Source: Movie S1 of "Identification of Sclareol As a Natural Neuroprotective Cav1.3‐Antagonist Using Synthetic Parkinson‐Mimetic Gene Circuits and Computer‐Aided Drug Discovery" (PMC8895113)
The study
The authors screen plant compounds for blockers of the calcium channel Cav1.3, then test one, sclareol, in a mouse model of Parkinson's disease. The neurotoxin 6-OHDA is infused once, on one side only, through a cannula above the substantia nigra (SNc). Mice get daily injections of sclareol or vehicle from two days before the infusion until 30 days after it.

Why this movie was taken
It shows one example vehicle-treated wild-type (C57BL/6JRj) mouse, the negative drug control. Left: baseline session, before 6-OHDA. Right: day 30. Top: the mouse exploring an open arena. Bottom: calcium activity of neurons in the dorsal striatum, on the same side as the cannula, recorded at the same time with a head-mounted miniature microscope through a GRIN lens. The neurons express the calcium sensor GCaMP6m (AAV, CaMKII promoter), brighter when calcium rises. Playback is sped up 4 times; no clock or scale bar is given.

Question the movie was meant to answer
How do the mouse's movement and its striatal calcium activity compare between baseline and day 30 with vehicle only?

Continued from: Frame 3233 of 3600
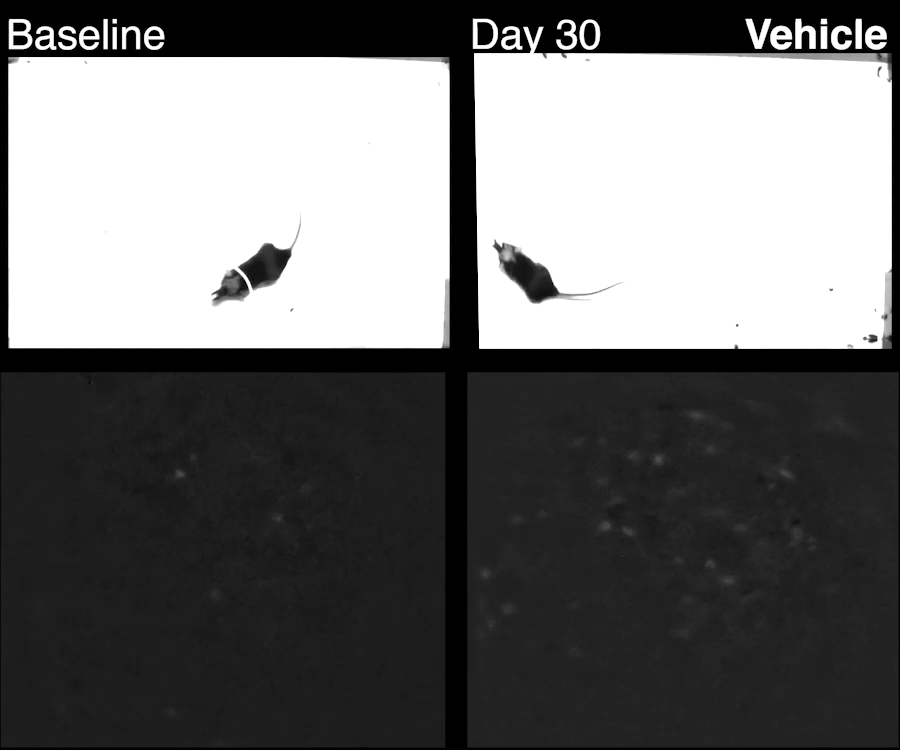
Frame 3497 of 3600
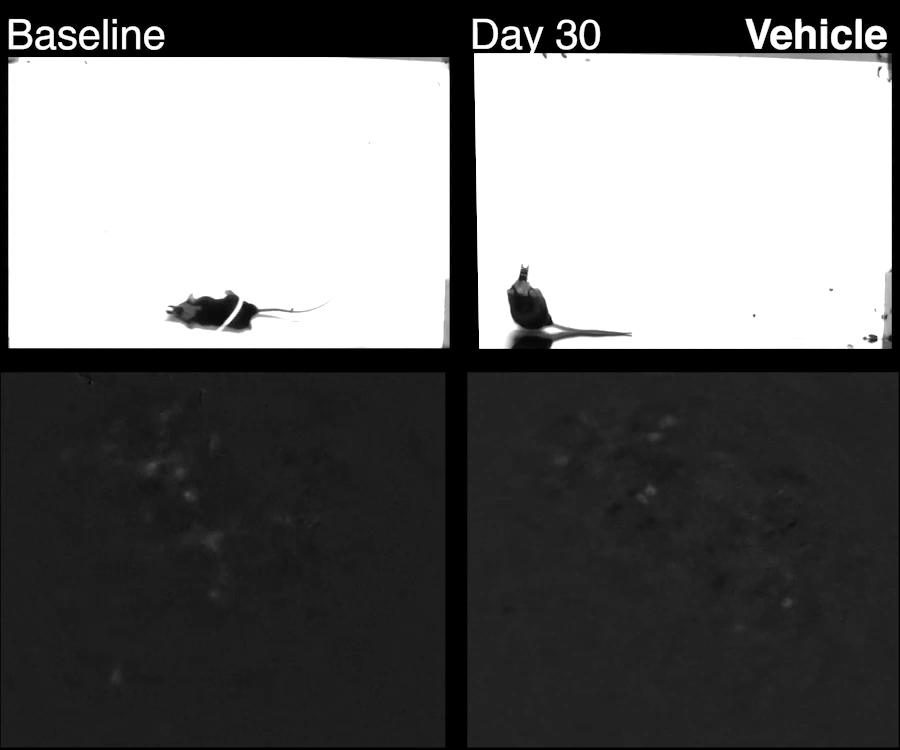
Both striata follow the animals' pauses in this interval, at opposite times. At baseline the mouse stops near a corner and only a few cells stay faintly active. As it moves off into the interior and starts clockwise laps, a compact cluster rises, dims, and is followed by a looser chain of active cells. Meanwhile the vehicle-treated striatum is strongly recruited: a bright clump plus scattered cells, then a dense group elsewhere in the field. It then fades to a few faint cells as that mouse, in turn, stops and holds one spot in a corner, so that the two sessions end about equally active. Movement-linked cortical or thalamic drive probably supports much of the wider day-30 activity, whether or not D2 disinhibition enlarges it. A changed sensor level could scale it but would not tie it to stopping and starting.

The day-30 mouse makes about nine clockwise laps and two or three counterclockwise before its stop. The baseline mouse makes about six, all clockwise. The baseline mouse is thus the more one-directional here, which argues against reading clockwise travel as a sign of one-sided dopamine loss.

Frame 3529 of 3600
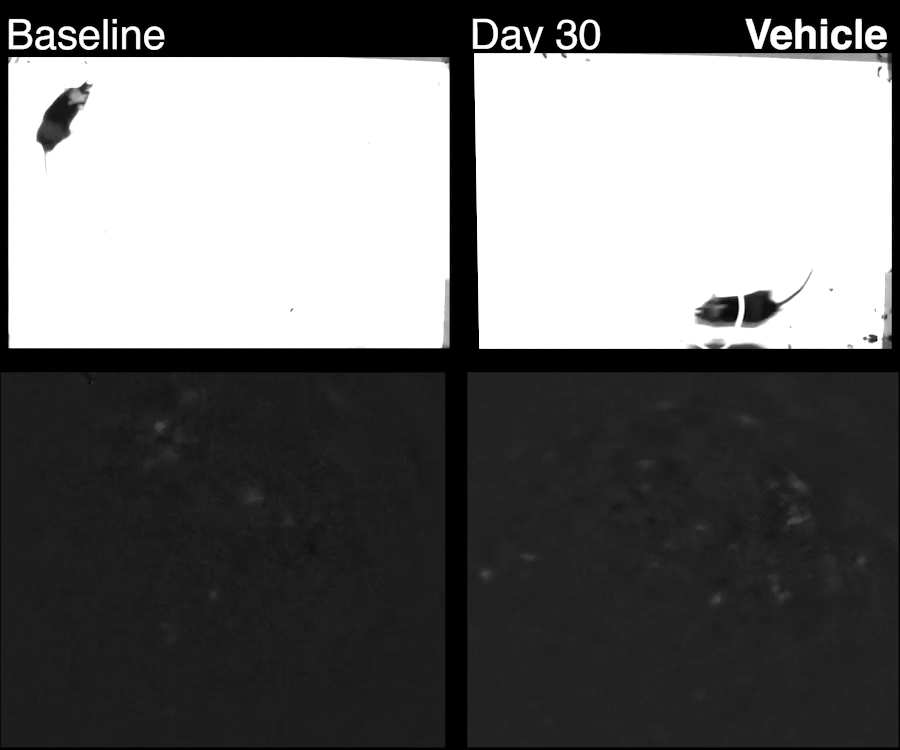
The day-30 striatum switches from sparse to widespread activity as the vehicle-treated mouse leaves a pause and runs. A few neurons carry raised calcium while it holds near the corner and starts up the end wall. Many scattered cells and a bright clump then rise along the next wall, and a broad, dimmer population remains as it nearly completes a clockwise lap. Movement-linked cortical or thalamic drive probably recruits these neurons, and D2 disinhibition might widen the response, although some arc-like streaks suggest tissue motion adds signal. This brisk run argues against severe slowing.

The baseline striatum does the opposite: its chain of active cells becomes diffuse and nearly fades while the mouse keeps travelling, before a few separate cells return. That mouse also makes a tight clockwise loop, turning back across the interior without a wall to guide it. Because this happens before 6-OHDA, clockwise turning, even off the wall, does not by itself indicate a lesion.

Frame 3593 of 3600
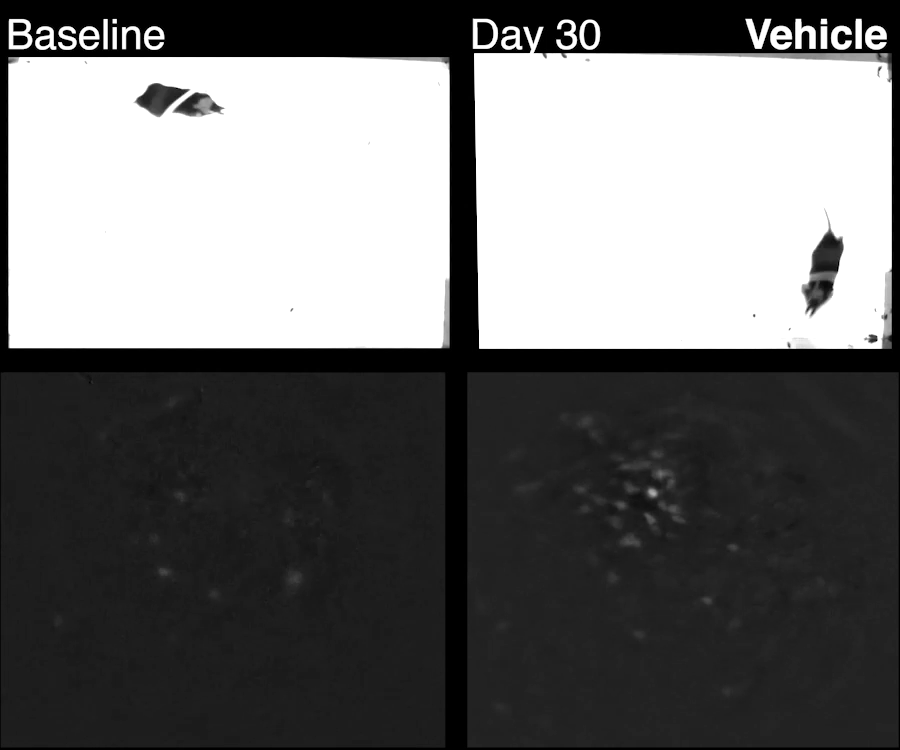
The vehicle-treated mouse's striatum ends with a strong surge around a reversal of travel. After nosing the wall, the mouse runs one to two laps counterclockwise while active cells shift from a compact group to a thin column, then to a few bright neurons. A dense cluster starts to rise while it still heads counterclockwise, and grows, with many outliers, as it turns back to clockwise; it then contracts around one bright cell. Much of this cluster lies where the earlier compact group was active, so neighbours are probably re-recruited by shared cortical input. Because the rise leads the turn, it could belong to preparing the switch rather than to the new direction.

The baseline mouse makes about two clockwise laps. A dozen scattered neurons rise as it noses a wall, give way to a column, then nearly vanish while it keeps travelling.

Here baseline, not day 30, is the one-directional session, which again shows that clockwise travel needs no lesion. Larger, more frequent day-30 recruitment is the steadier difference. Dopamine loss could produce it through D2 disinhibition or through activity in both cell types, but neither dopamine loss nor cell type is visible, and expression or focus may contribute.

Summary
Dopamine from the SNc tunes how dorsal striatal spiny neurons respond to cortical and thalamic input, and those responses bias movement. GCaMP6m reports the neurons' calcium but cannot separate D1 from D2 cells.

At baseline, the mouse explores at a moderate pace with long stops. Its striatum alternates near silence with brief bursts, about 8 active spots at a time on average. Broad bursts around 349, 1861 and 2713 rival ordinary day-30 activity.

At day 30 with vehicle, the mouse runs almost without rest and its striatum carries about 23 active spots at a time, over a wider area. This activity is episodic too. It surges across most of the field around 853, 1165, 1411 and 2665, and drains to a few cells when the mouse stops, as around 2929 and 3493.

In both sessions the active ensemble changes from moment to moment, probably as input shifts, and is larger during travel than during sustained stops.

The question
For calcium, the answer is clear for this one mouse: day 30 shows nearly three times as many active spots, more widely spread, and almost never the near silence that fills about a fifth of baseline. Extra running does not explain it all, because day 30 exceeds baseline at similar speeds (about 23 against 10 spots) and during sustained stops (about 10 against 4). Hyperactive spiny neurons after dopamine loss would fit, and slice work found both D1 and D2 cells more active (PMC6767564). Higher sensor expression, focus or display level could also raise the count, and neither cell type nor dopamine loss is shown.

For movement, the day-30 mouse travels at least twice as far and pauses less than half as often. It makes about 76 net clockwise laps against 34 at baseline, but relative to the distance run this is the same. The clockwise share of its headings, about three quarters against two thirds at baseline, overlaps within sampling error. So turning direction was present before 6-OHDA, and the change is in the amount of travel. That is unexpected, since 6-OHDA usually reduces the distance mice travel (PMC10866897). One mouse cannot establish a vehicle effect, and frames between those checked could hide short reversals.

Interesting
1. The vehicle-treated mouse is more active, not slower, and circles in the direction it already favoured. Possible causes are a partial lesion, arena familiarity, an individual trait, or the one-sided lens and microscope. The sclareol example in the paper's other movie shows almost no net laps in either session and less travel at day 30, so the circling is not a general feature of the set-up. Confidence is high for the measurement, low for the cause. Test: count dopamine neurons in this animal, and compare distance and turns before and after sham infusion.

2. The sharpest day-30 rises in activity tend to come when the mouse is moving more slowly than usual, several of them at an about-face (853, 1165, 1411), and one begins during a corner stop just before departure (2461). These neurons may be recruited by switching or launching an action more than by steady running. Confidence is low to moderate; the link to reversals alone is not beyond chance, and head jerks could add signal. Test: align motion-corrected single-cell calcium to turn and start times from full-rate tracking, and silence cortical input.

3. Active cells are only slightly closer together than chance in both sessions, and compact groups still form at day 30 (around 1849 and 3593). This fits a miniscope study in which the lesion itself left the spatial pattern of co-activity unchanged (PMC11418934). Confidence is moderate for the groups, low for their cause. Test: correlate activity with distance in identified D1 and D2 neurons, with lesion histology.

